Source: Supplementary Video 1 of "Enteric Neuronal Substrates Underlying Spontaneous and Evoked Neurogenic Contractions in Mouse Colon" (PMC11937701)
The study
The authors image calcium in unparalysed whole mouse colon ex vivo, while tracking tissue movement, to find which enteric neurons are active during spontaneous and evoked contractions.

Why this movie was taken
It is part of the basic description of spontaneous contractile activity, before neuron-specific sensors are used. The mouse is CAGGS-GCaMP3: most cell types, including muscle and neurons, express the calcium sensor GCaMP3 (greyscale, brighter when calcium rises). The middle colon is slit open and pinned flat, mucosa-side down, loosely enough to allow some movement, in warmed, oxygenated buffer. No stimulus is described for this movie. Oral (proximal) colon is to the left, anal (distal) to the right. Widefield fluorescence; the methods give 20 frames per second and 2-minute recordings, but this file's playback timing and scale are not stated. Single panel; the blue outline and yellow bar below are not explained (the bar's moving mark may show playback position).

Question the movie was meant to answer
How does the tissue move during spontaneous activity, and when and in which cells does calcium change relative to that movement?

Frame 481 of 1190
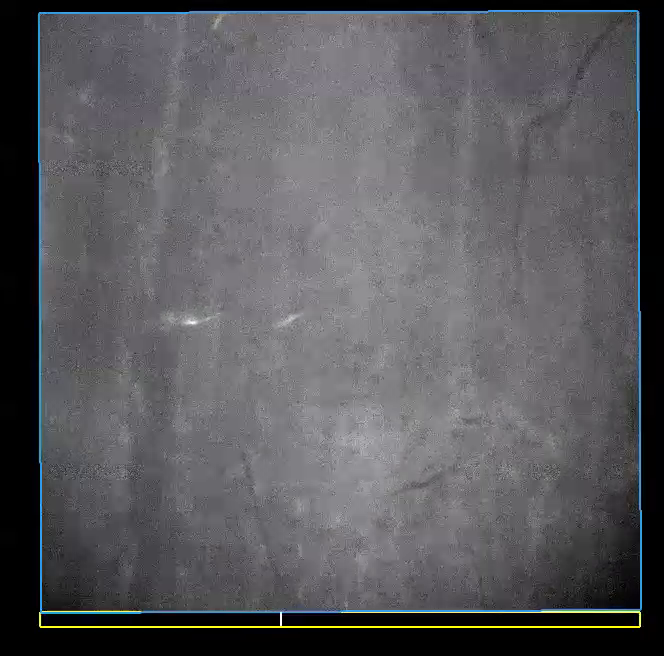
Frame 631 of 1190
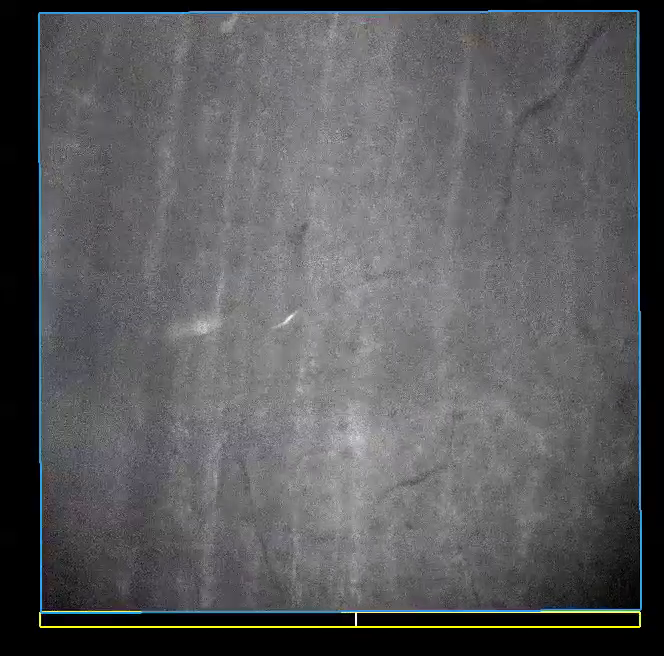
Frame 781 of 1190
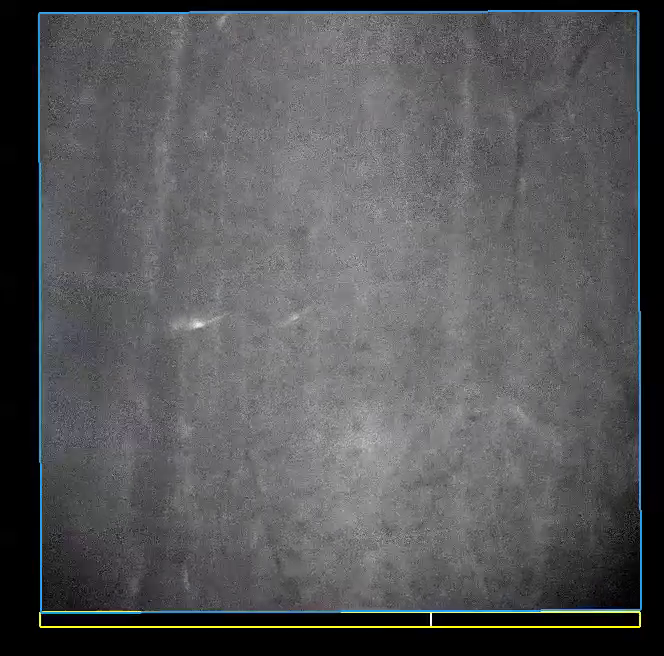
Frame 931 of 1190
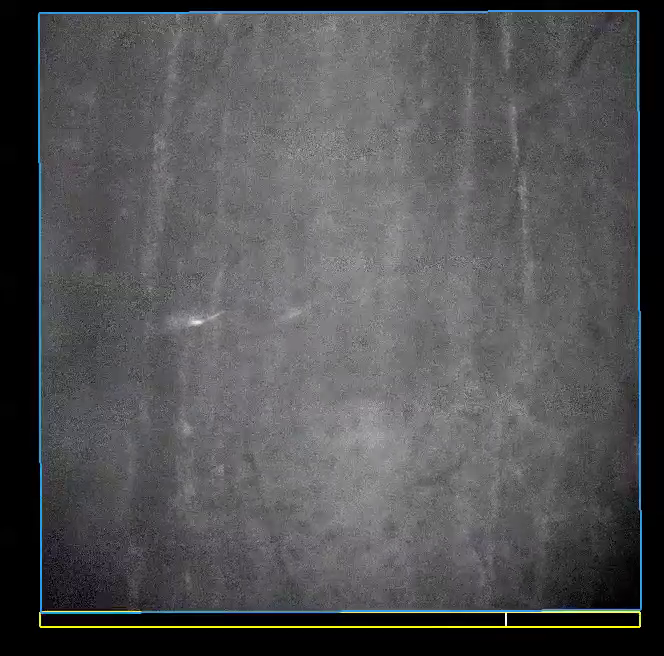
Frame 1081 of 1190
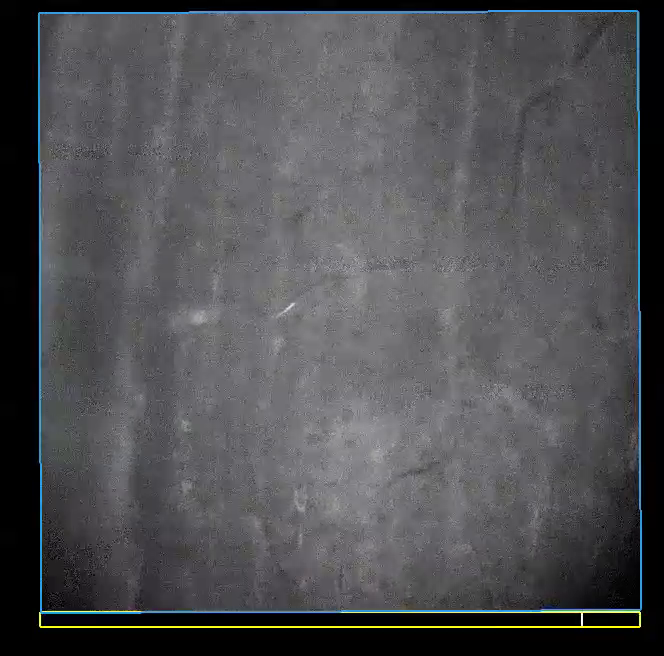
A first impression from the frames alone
Every second volley is strong mid-wall, keeps its parity across a missed beat, and may follow a wall tilt that begins before the bundles light. Numbering volleys from frame 638 as 0, the strong mid-wall ones near 638, 724, 810, 985 and 1071 are all even-numbered. The weak one near 896 is also even-numbered, so the pattern skips a beat and resumes in register. A marker not used in the notes varies with it: in frames 631, 645, 713, 815, 985, 1081 and 1087 the oral spindle-like cell is blurred while the second vessel segment is sharp. At 883, 917, 931 and 951, around the missed beat, the spindle is sharp and the second segment faint. At 713, before the volley near 724, the tilted state is present although mid-wall bundles are quiet. Inference: a slower mechanical cycle of about 86 frames, perhaps longitudinal muscle or tissue outside the field, could stretch or position the wall so that alternate volleys recruit more muscle. Alternatively, tilt simply improves focus, or refractoriness produces true 2:1 recruitment and pulls the wall.

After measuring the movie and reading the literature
Every-second flash is a focus effect
In one resting mouse colon the ring-muscle flashes look sharpest on every second beat because the wall, as seen from above, draws together lengthwise and moves into focus on those beats; the total light per flash does not consistently alternate.

What cannot be known from this film comes first: with one focal plane, neither depth nor force can be measured, so the cause of the wall movement is untested. One test also went against the most exciting reading: circular muscle at the anal edge usually lights before the wall movement starts (5 of 6 events).

The first reader's pattern is real. After the large neurogenic contraction, circular volleys recur about every 42 frames. Seven of nine even-numbered volleys have sharp, strong mid-wall bundles; the ones at 899 and 1151 do not, and odd ones are weak. The reader's spindle marker was too noisy to confirm, though the second vessel segment does vary.

The strong volleys do not clearly contain more calcium signal. Fine contrast is 1.3-1.9 times that of the neighbouring volleys in 6 of 6 events, but integrated light is not: the median ratio is 1.03-1.11 in fixed regions and 0.89-1.03 in regions that follow the tissue, with individual events scattering widely. Even against odd gives p=0.54. As the mid-wall sharpens, the oral bundle blurs. So the alternation is mainly a change of focus, which is the alternative the reader offered and close to its own refuting test.

Something does change the focus. In 6 of 6 events, landmarks on the oral and lower vessels draw together by 14-22 pixels, against 0-1.6 on other volleys from 507 on. Dense flow puts this in one strip, stretched on its oral side and absent at the next volley. It begins before the local mid-wall bundle in 5 of 6 events, not the 6 of 6 I first scored; the 793 event fails. The reader's idea that a tilt precedes local lighting therefore holds in part, but a circular wave is usually already under way at the anal edge.

Longitudinal muscle could cause it, but so could a passive pull or a buckling sheet that only looks shorter from above. Fibre-like contrast stayed at 0.5-0.8 at the events, against 1.2-2.6 in the large contraction, though that control missed faint visible fibres. None of five other movies shows the sawtooth. The kept register is weak evidence for coupling, as a free rhythm would do the same.

Figures 1 and 2 of the source show phasic volleys and the longitudinal-before-circular order in the large contraction, not this pattern. Longitudinal shortening ahead of circular constriction, and passive interaction of the layers, are already described. What is left is one preparation, six events, and a caution against reading sharpness as recruitment.

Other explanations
1. Circular-muscle wave from the anal side pulling the wall passively: about 35% as cause of the shortening. For: upper anal bundle starts first in 5 of 6 at 20%. Against: that bundle fires on every volley, the shortening does not.

2. Buckling or tilting of a loosely pinned sheet, so that spacing falls by projection: about 25%. For: abrupt onset, focus change, slow recovery; a tilt of about 20 degrees would shorten a projected length by 6% (geometry, not measured). Against: same strip in 6 of 6 with oral stretch, which buckling could also give.

3. True 2:1 circular recruitment: about 7%. For: 4-5 of 6 events have slightly larger untracked integrated signal. Against: tracked median ratio 0.89-1.03.

4. Compression: rejected as the cause. Keyframes every 120 frames alter fine texture but do not coincide with the events as a set.

5. Parity as proof of coupling: weak. Six events of one parity has a chance of about 3%, a free rhythm of about 86 frames would do the same, and beats at 899 and 1151 are missing.

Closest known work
Nearest, PMC5900429 (opened): review of longitudinal strain mapping; shows longitudinal shortening ahead of circular constriction in peristalsis, fast phasic longitudinal and ripple contractions outside peristalsis, and warns of passive interaction between layers. Left as new: half-rate projected shortening beside every-beat circular volleys, in one mouse preparation, cause unknown.

PMC5401895 (opened): rabbit colon, circular ripples versus fast phasic, chiefly longitudinal contractions; no 2:1 relation in the passages read, no calcium.

PMC7806270 (opened): mouse colon submucosal ICC fire at about 15 per minute, like these volleys (about 14 per minute if 10 frames per second); notes movement artefacts from contraction.

PMC4639702 (opened): GCaMP3 imaging in intact mouse colon with motion tracking; not this rhythm.

PMC11937701 (opened, source): see above.

PMC10703907 (abstract only): circular and longitudinal coordination in mouse small intestine.

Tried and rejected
Withdrawn: 'shortening leads in 6 of 6' (5 of 6 with matched thresholds) and 'residual 10-20% extra recruitment' (not consistent after tracking).

Longitudinal-fibre test with positive control: elongated contrast reaches 1.2-2.6 in the large contraction (frames 151-201) against 0.5-0.8 at all six events. But the control missed the visible fibres near frame 137 in both regions and may be affected by motion and focus, so faint fibre calcium is not excluded. A small rise at events (about 0.6 to 0.75) in one region fits sharpening or weak fibres.

First tracker failed on a library argument; replaced by one that recovered a known shift. Template tracking failed in mmc6; a column tracker that recovers the main-movie sawtooth was used instead. Horizontal-streak maps showed nothing consistent. Searches found no 2:1 mouse-colon paper; the collection is only openly licensed papers.

